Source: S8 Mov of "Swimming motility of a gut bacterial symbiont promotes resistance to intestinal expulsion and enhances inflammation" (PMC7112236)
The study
The authors colonise germ-free larval zebrafish with a gut Vibrio strain or its motility and chemotaxis mutants, image the living animals by light sheet fluorescence microscopy, and test how bacterial swimming relates to gut colonisation and the host inflammatory response.

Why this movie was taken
It follows host cells that express the inflammatory cytokine gene tnfa, to help judge what kind of cells they may be. It shows one live, anaesthetised transgenic tnfa:GFP larva; GFP (shown in grey) reports tnfa promoter activity. The caption does not say which bacteria, if any, the fish carries. Other tissues (yolk, swim bladder, ventral skin) can be autofluorescent, so not all bright signal is reporter. Single panel; each frame is a maximum intensity projection of a 3D stack through the full intestinal volume. The gut is imaged in subregions joined afterwards. Arrowheads, where present, mark gut-associated tnfa-positive cells. Printed clock 0.0 to 17.0 h; frame interval not stated. Scale bar 200 µm.

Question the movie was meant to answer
Where are the tnfa:GFP-positive cells in and around the gut, what do they look like, and what, if anything, do they do over time?

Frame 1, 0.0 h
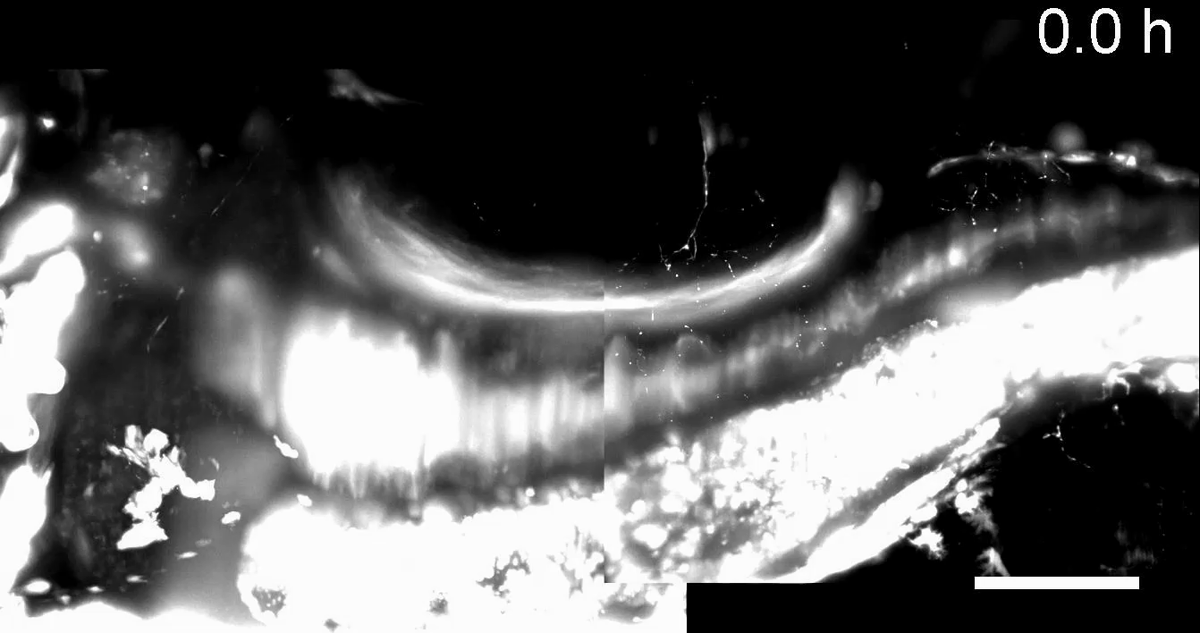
The intestine of a larval zebrafish is a single-layered epithelial tube, wide at the anterior bulb beneath the swim bladder and narrowing toward the vent, with yolk and skin ventral to it. Its epithelium faces luminal microbes, while macrophages and neutrophils patrol the surrounding tissue. Microbial products or damage can switch on *tnfa*, a cytokine gene that recruits and activates immune cells; in zebrafish, macrophages are a well-known source (PMC4521581), and epithelial cells can also express it. GFP reports promoter activity, not secreted cytokine, and because GFP is stable it can outlast transcription. Cell shape and migration over the next 17 h may help separate motile immune cells from fixed tissue.

At the start, a few compact or elongated bright bodies lie just outside the bulb, between it and the yolk and toward the head. They are tnfa-positive cell candidates, probably immune cells, though one frame cannot show whether they move. The bulb itself is saturated and crossed by light-sheet shadow stripes. In another larva of this study, single optical planes show such a striped glow filling the lumen in both colour channels inside a dark wall, so luminal autofluorescence is the likelier source here, though epithelial reporter cannot be excluded under the glare. The yolk, swim bladder rim and ventral skin probably shine largely by autofluorescence. Fine branched processes over the swim bladder resemble neurites, but their identity is uncertain.

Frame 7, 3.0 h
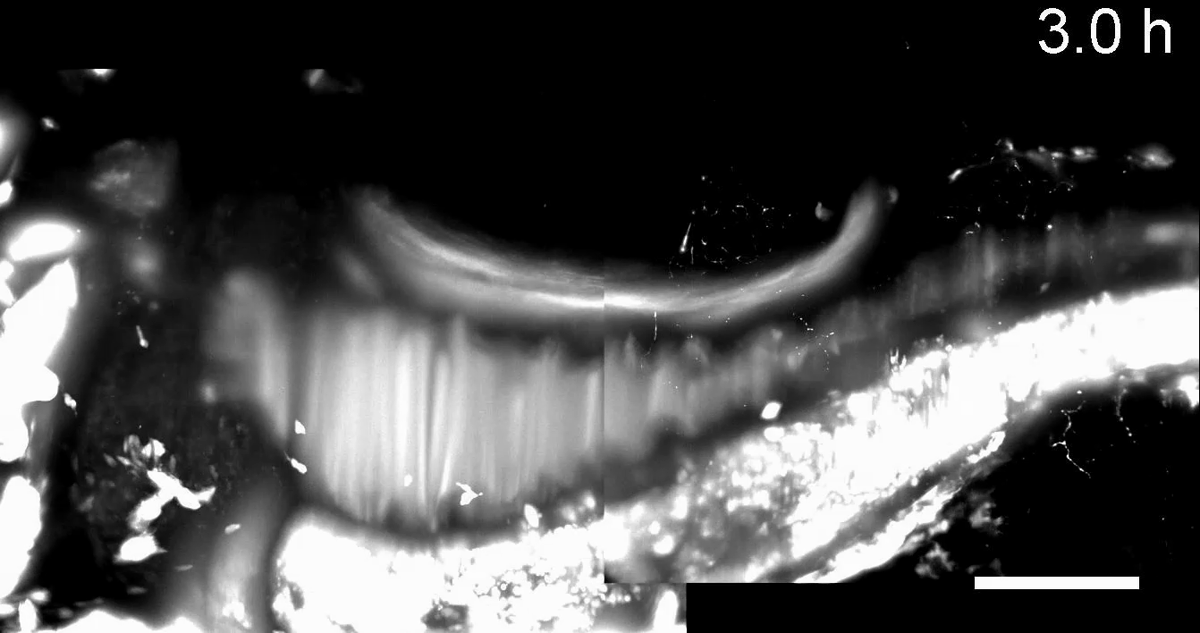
Discrete, probably tnfa-positive cells now show up along the gut–yolk boundary, and they behave like motile immune cells. From about 2 h, a long, curved cell lies over the ventral bulb; by 3 h a cell near there is more compact with short projections. Farther back, an angular cell appears by 2.5 h above the yolk and rounds up slightly by 3 h. At the bulb's head-facing ventral corner a slender body stays in place, while small rounded bodies come and go beside it from 2 h. Such changes within half an hour suggest crawling leukocytes, probably macrophages, rather than epithelium, though arrival, new promoter activity and unmasking as glare falls are all possible. The clustered bodies toward the head largely stay put, so they may be less motile cells or autofluorescent tissue.

The bulb distends and stays distended, its rear half deepening from roughly 135 to 195 µm and pressing the yolk ventrally, which fits a filling lumen more than a passing contraction. Its glow fades steadily. GFP is stable, so epithelial tnfa shutdown explains this poorly; dilution or loss of luminal contents and bleaching both could, and the swim bladder rim dims over the same hours. The branched processes persist in part, consistent with neurites but still unidentified.

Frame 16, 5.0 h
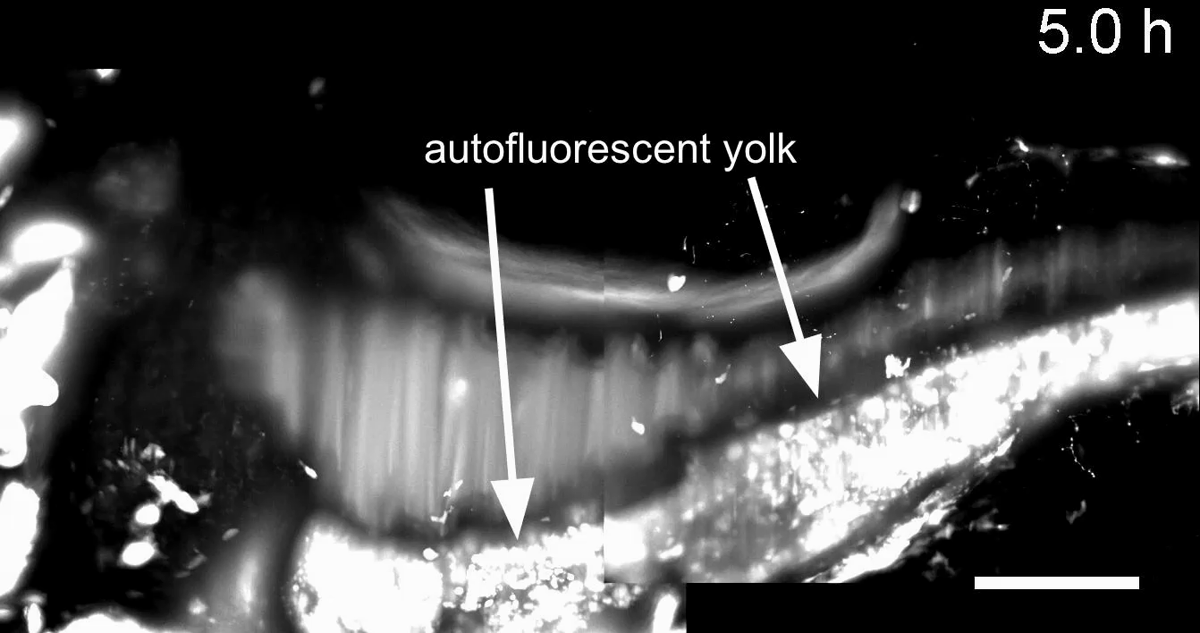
Motile, probably tnfa-positive cells now roam the gut surface, behaving like macrophages more than epithelium. The compact cell above the yolk seems to move headward by 4.0 h and stretches into a tailed shape by 4.5 h. At 5.0 h one rounded cell lies farther headward and a smaller elongated one lies behind; either could be it, so its speed is uncertain. Near the ventral bulb, a cell lies flat along the yolk boundary at 4.0 h, is compact at 4.5 h and has thin, branching projections at 5.0 h, if it is the same cell. A lobed cell farther back reshapes but stays local. A compact body also appears at the swim bladder rim by 5.0 h, by migration or new reporter expression. Within the bulb's outline a larger, blurred body, probably deeper, shifts tailward by roughly 40 µm and then 80 µm per half hour from 4.0 to 5.0 h; drift in the lumen and crawling on a deeper wall would both do this. Projection cannot show which cells lie within the gut wall.

The authors' label confirms the yolk is autofluorescent. The bulb and swim bladder rim both dim, strengthening the case for some bleaching. The fine processes look more broken, through degeneration or fading.

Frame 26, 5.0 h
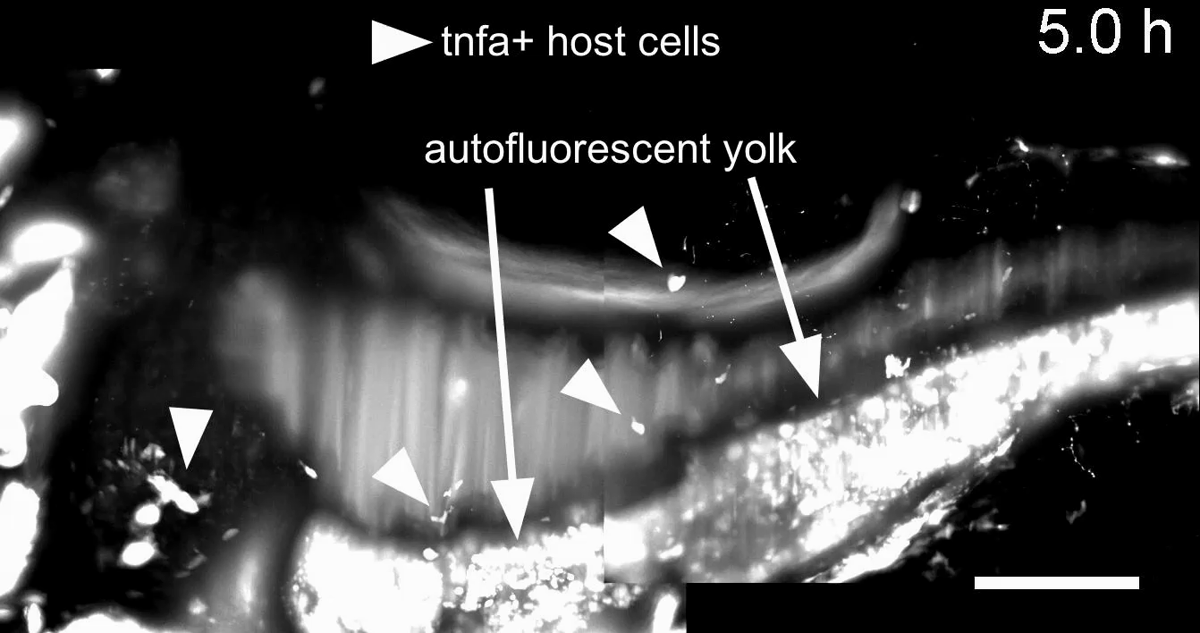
The living system does not advance here: the clock holds at 5.0 h while the authors mark four example sites of tnfa-positive host cells, so these tell us about cell identity rather than behaviour. They mark the compact cell at the swim bladder rim, the rounded cell over the rear of the bulb, the thin, branched cell at the bulb's ventral edge, and an elongated body in the cluster toward the head. That last label corrects my earlier doubt: at least part of the cluster is reporter-expressing rather than autofluorescent, though its other bodies remain unassigned.

The marked cells range from rounded to branched. Macrophages elsewhere switch between such shapes as they crawl and probe, so one population in different states is plausible, but the reporter alone cannot exclude several cell types. The lobed cell above the yolk, the blurred spot over the bulb and the fine processes are unmarked, which leaves their identity open.

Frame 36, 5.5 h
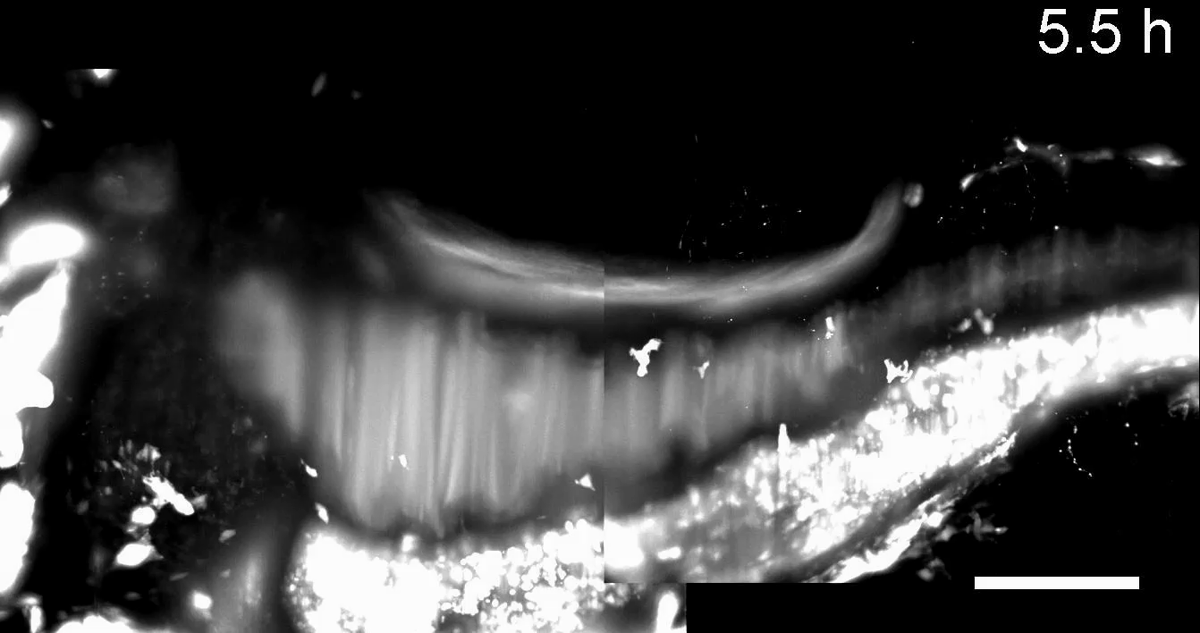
The tnfa-positive cells rearrange across the gut within half an hour, which strengthens the case for crawling leukocytes over fixed epithelium. The marked cells at the swim bladder rim and over the rear bulb have left their sites, and a larger, branched cell now lies between them, over the dorsal rear bulb. Either could have spread into it, since both sites are only about 85–100 µm away, or about 3 µm/min. That lies between mean macrophage (about 2 µm/min) and neutrophil (about 4 µm/min) speeds on the larval heart (PMC7604347) and well above tnfa-positive macrophages at a fin wound (0.3 µm/min; PMC4521581), so pace alone does not name the cell type; two touching cells could also look like this in projection. The small elongated cell just behind probably moved slightly headward and became Y-shaped.

The thin, branched cell at the ventral bulb is gone from its site; a small body higher over the bulb may be that cell. An angular cell at the rear ventral edge and an upright one at the yolk are newly evident, by migration or new expression. The blurred, unmarked body over the bulb has moved on tailward by about 80 µm, so it is not fixed gut tissue.

The lobed cell above the yolk and the head-side cluster stay put, so motility differs among these cells, perhaps by state or cell type.

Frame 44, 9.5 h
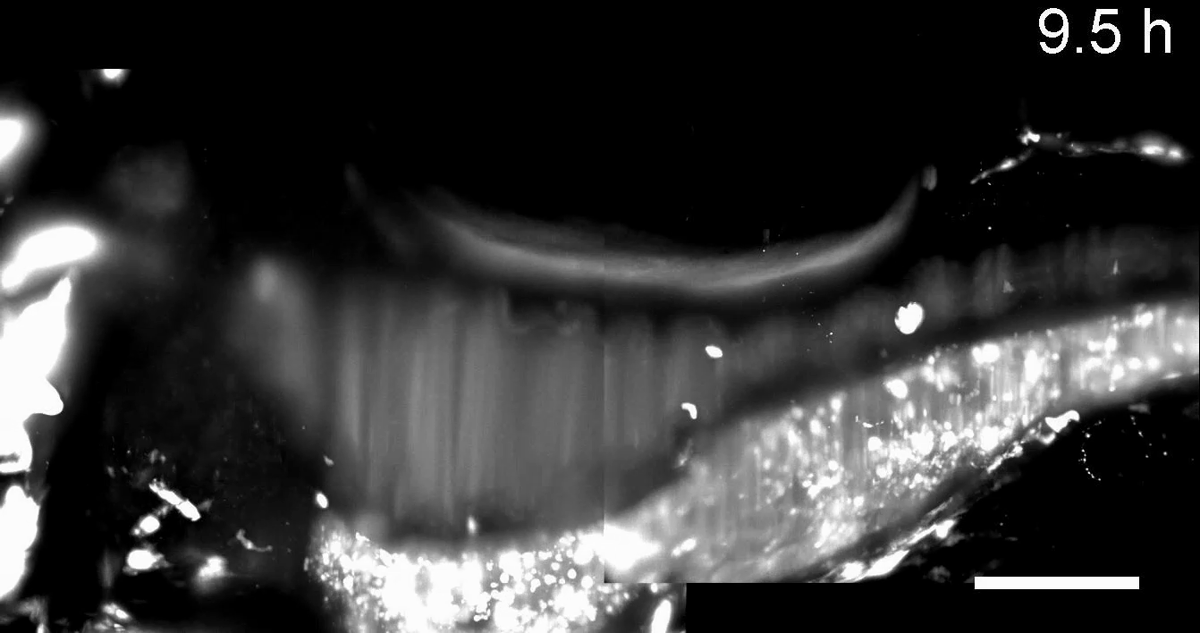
Two separate large tnfa-positive bodies, one travelling and one gathering at a fixed site, now dominate the gut behind the bulb. At 6.0 h a branched, trailing cell lies along the gut–yolk boundary. A large, smooth, blurred body is over the rear bulb at 7.0 h and, if it is one object, shifts tailward along the gut by about 110 µm by 7.5 h, 65 µm by 8.0 h and 160 µm by 8.5 h, and is not seen there at 9.0 h. It may be the blurred body seen over the bulb earlier, although none is clear at 6.5 h. Steps of 2–5 µm/min fit a leukocyte, but the rounded form and steady one-way course along the gut axis fit transport in the lumen just as well.

The second body forms where the lobed cell had been. A ring-shaped neighbour lies beside that cell at 6.5 h and an angular, tailed one at 7.5 h. At 8.0 h the site holds a compact round body about 28 µm wide, next to the passing smooth body. It is still there when the smooth body has gone farther tailward at 8.5 h, and at 9.5 h it lies roughly 40 µm more dorsally. Rounding of one cell, two cells pressed together, engulfment, or rounding before death are possible; projection cannot decide.

Smaller cells over the rear bulb still reshape, whereas the head-side cluster largely stays put. Bulb and swim bladder rim dim in parallel by about 40% from 6.0 to 9.5 h while the yolk loses under 10%, so bleaching alone, if uniform, is not enough; rim glow that is partly scattered bulb light could explain the match.

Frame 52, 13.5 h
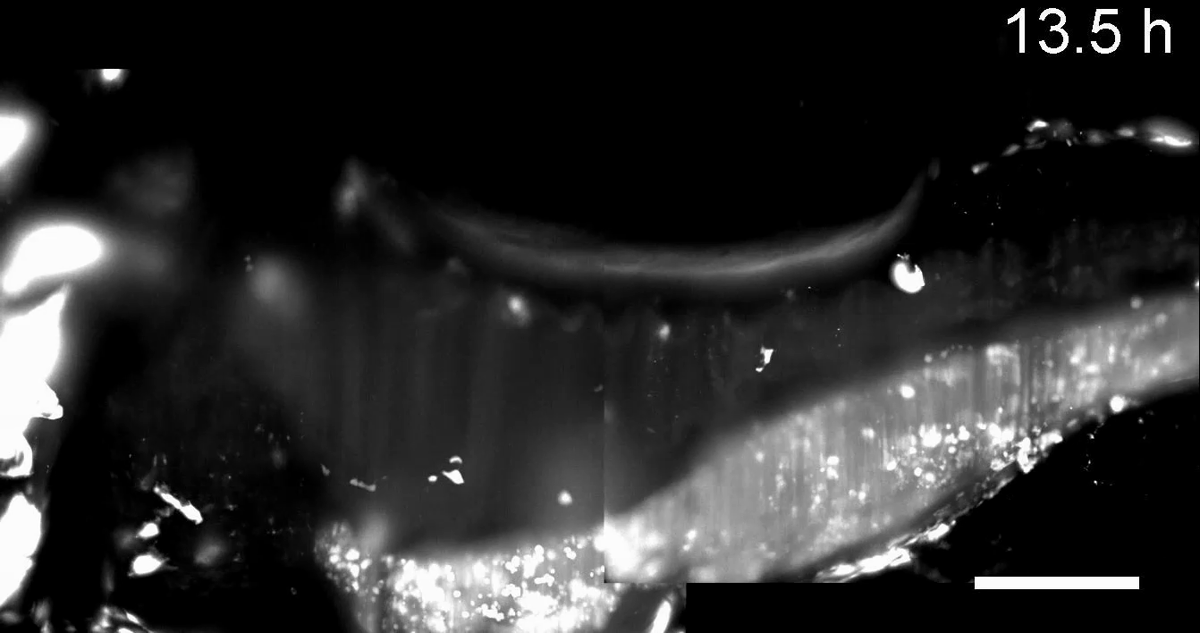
The large tnfa-positive body that formed at the lobed cell's site is behaving like living, motile material, which weakens my earlier suggestion of rounding before death; it says nothing about the separate body that travelled tailward. It becomes notched by 10.0 h, drops roughly 35 µm to the yolk boundary at 10.5 h, is ruffled by 11.0 h, then moves roughly 50 µm dorsally by 11.5 h as a curved form. It is cup-shaped at 12.0 h, a smooth oval about 50 µm farther ventrally at 13.0 h, and cupped and dorsal again at 13.5 h. Its width varies between about 30 and 43 µm. Staying local while reshaping this much fits a macrophage surveying or engulfing material, but no target is visible. Two touching cells are equally possible, because neighbours met at this site earlier; tnfa-positive macrophages at fin wounds make frequent contacts lasting about 50 min (PMC4521581).

Smaller cells keep changing sites and shapes over the bulb. A sinuous one near its ventral side at 13.0 h may be the branched one slightly headward at 13.5 h. More such bodies are scattered there now, through recruitment, new promoter activity or unmasking as the bulb darkens. A round body farther tailward shows at 10.5 h and again at 11.5 h, but not at 11.0 or 12.0 h, so it may be different cells or one leaving and returning.

The marked elongated body toward the head keeps its shape and its place beside its neighbours, so motility still differs among tnfa-positive cells.

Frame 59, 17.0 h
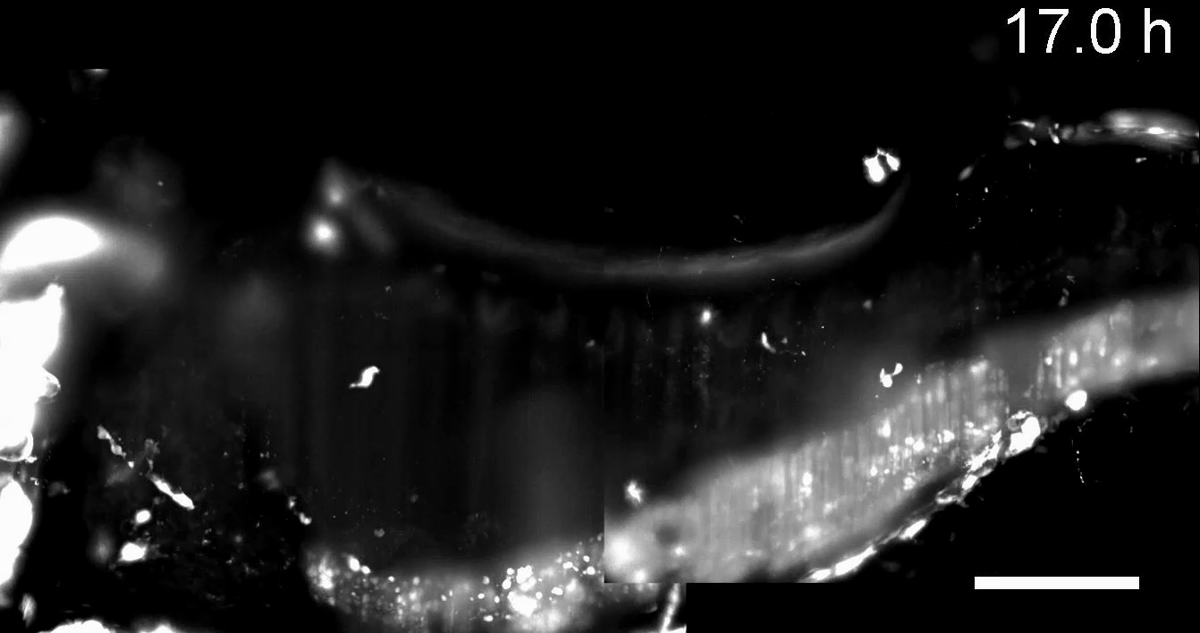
The large tnfa-positive body behind the bulb climbs off the gut, which argues strongly for motile leukocytes, probably macrophages, and against this body lying in the lumen. Between 13.5 and 14.0 h it moves roughly 70–100 µm dorsally (2–3.5 µm/min) and resolves into two bodies at the rear swim bladder rim, 25–30 µm wide each. A single-cell reading now looks doubtful: two touching cells separating is more likely, though division remains possible. The pair then lingers near the bladder's rear tip, overlapping as a lobed form at 14.5 h, appearing as one small compact body at 15.0 h, lobed again later and branched at 17.0 h. What holds them there is not visible.

Smaller cells keep turning over on the bulb: a chain at 14.0 h, bodies linked by a thin strand at 14.5 h, a string of bodies at the front edge of the yolk at 16.0 h, an S-shaped cell at 17.0 h, and a branched one at the rear gut–yolk boundary. Half-hour sampling prevents linking them reliably. Fine puncta in columns stand out over the rear bulb now that its glow is low; whether they are epithelial, luminal or debris is unknown.

The marked head-side body remains anchored, so tnfa expression may span motile and sessile cells. The yolk's upper surface below the bulb recedes slightly, but its lower edge is out of view and the rear yolk shows no sustained thinning since about 4 h, so absorption cannot be told from displacement.

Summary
The larval gut is an epithelial tube surveyed by immune cells, and microbial signals or damage can switch on tnfa in them. GFP reports promoter activity, not secreted TNF, and may outlast transcription. At 0.0 h, tnfa-positive candidates were clear mainly toward the head, because bright bulb and yolk signal could hide others. The bulb distended over the first hours. From 2–5 h, discrete cells appeared along the gut–yolk boundary, over the bulb and at the swim bladder rim, changing shape or site within half an hour. The 5.0–5.5 h rearrangement suggests speeds near 3 µm/min, if cells were matched correctly. Two large bodies then differed. One, smooth and blurred, travelled tailward along the gut from 7.0 to 8.5 h, perhaps from the bulb since 4.0 h, and was lost. The other formed at the lobed cell's site by 8.0 h, reshaped locally to 13.5 h, then moved 70–100 µm dorsally by 14.0 h and resolved into two bodies, which stayed near the swim bladder's rear tip to 17.0 h. The head-side bodies largely stayed put. Bulb glow faded in parallel with the swim bladder rim, through bleaching, loss of luminal contents, or both, with the rim perhaps partly lit by the bulb.

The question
The movie answers partly. It shows clearly that discrete tnfa-positive cells lie on or near the bulb, along the gut–yolk boundary, at the swim bladder and toward the head (marked at 5.0 h). They range from round to elongated, lobed or branched, and many move or reshape (5.0 to 5.5 h, 7.5 to 8.0 h, 13.5 to 14.0 h), while the head-side body stays anchored. This favours motile leukocytes, probably macrophages, over fixed epithelium; in another larva of this study most tnfa-positive bodies near the gut overlap the channel carrying an mpeg1 macrophage reporter, although that channel also shows bacteria. Speeds near 3 µm/min lie between larval macrophages and neutrophils elsewhere (PMC7604347), so without a lineage marker this movie cannot exclude neutrophils or mixed types. Projection hides whether cells lie in the gut wall, half-hour sampling limits tracking, and bulb glare prevents ruling out epithelial expression.

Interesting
1. Two tnfa-positive bodies end up together at the swim bladder's rear tip (14.0–17.0 h). They could be macrophages that met above the yolk by 8.0 h and stayed in contact, or daughters of one cell. Confidence in their association is moderate, since projection could overlap them. Faster 3D imaging with membrane and nuclear markers would decide.

2. A large blurred body moves only tailward along the gut, by some 330 µm between 7.0 and 8.5 h. It could be a shed tnfa-positive cell carried in the lumen or a leukocyte crawling on a deeper wall. Confidence in the movement is moderate, in its cause low. Single optical planes every few minutes with the lumen outlined would decide.

3. Sessile head-side bodies coexist with roaming cells. This could reflect resident versus recruited macrophages, or another tnfa-expressing cell type. Confidence in the motility difference is high, in its cause low. Crossing to mpeg1 and mpx reporters, with photoconversion to trace origin, would test it.

4. Fine, neurite-like processes over the swim bladder break into fragments between 0.0 and 5.0 h, and those behind and below the gut, already beaded at the start, become more so by 9.5 h. They could be degenerating axons, perhaps stressed by imaging, but fading could make intact ones look broken. Confidence is low. A neuronal reporter, compared between larvae imaged often and rarely, would test this.

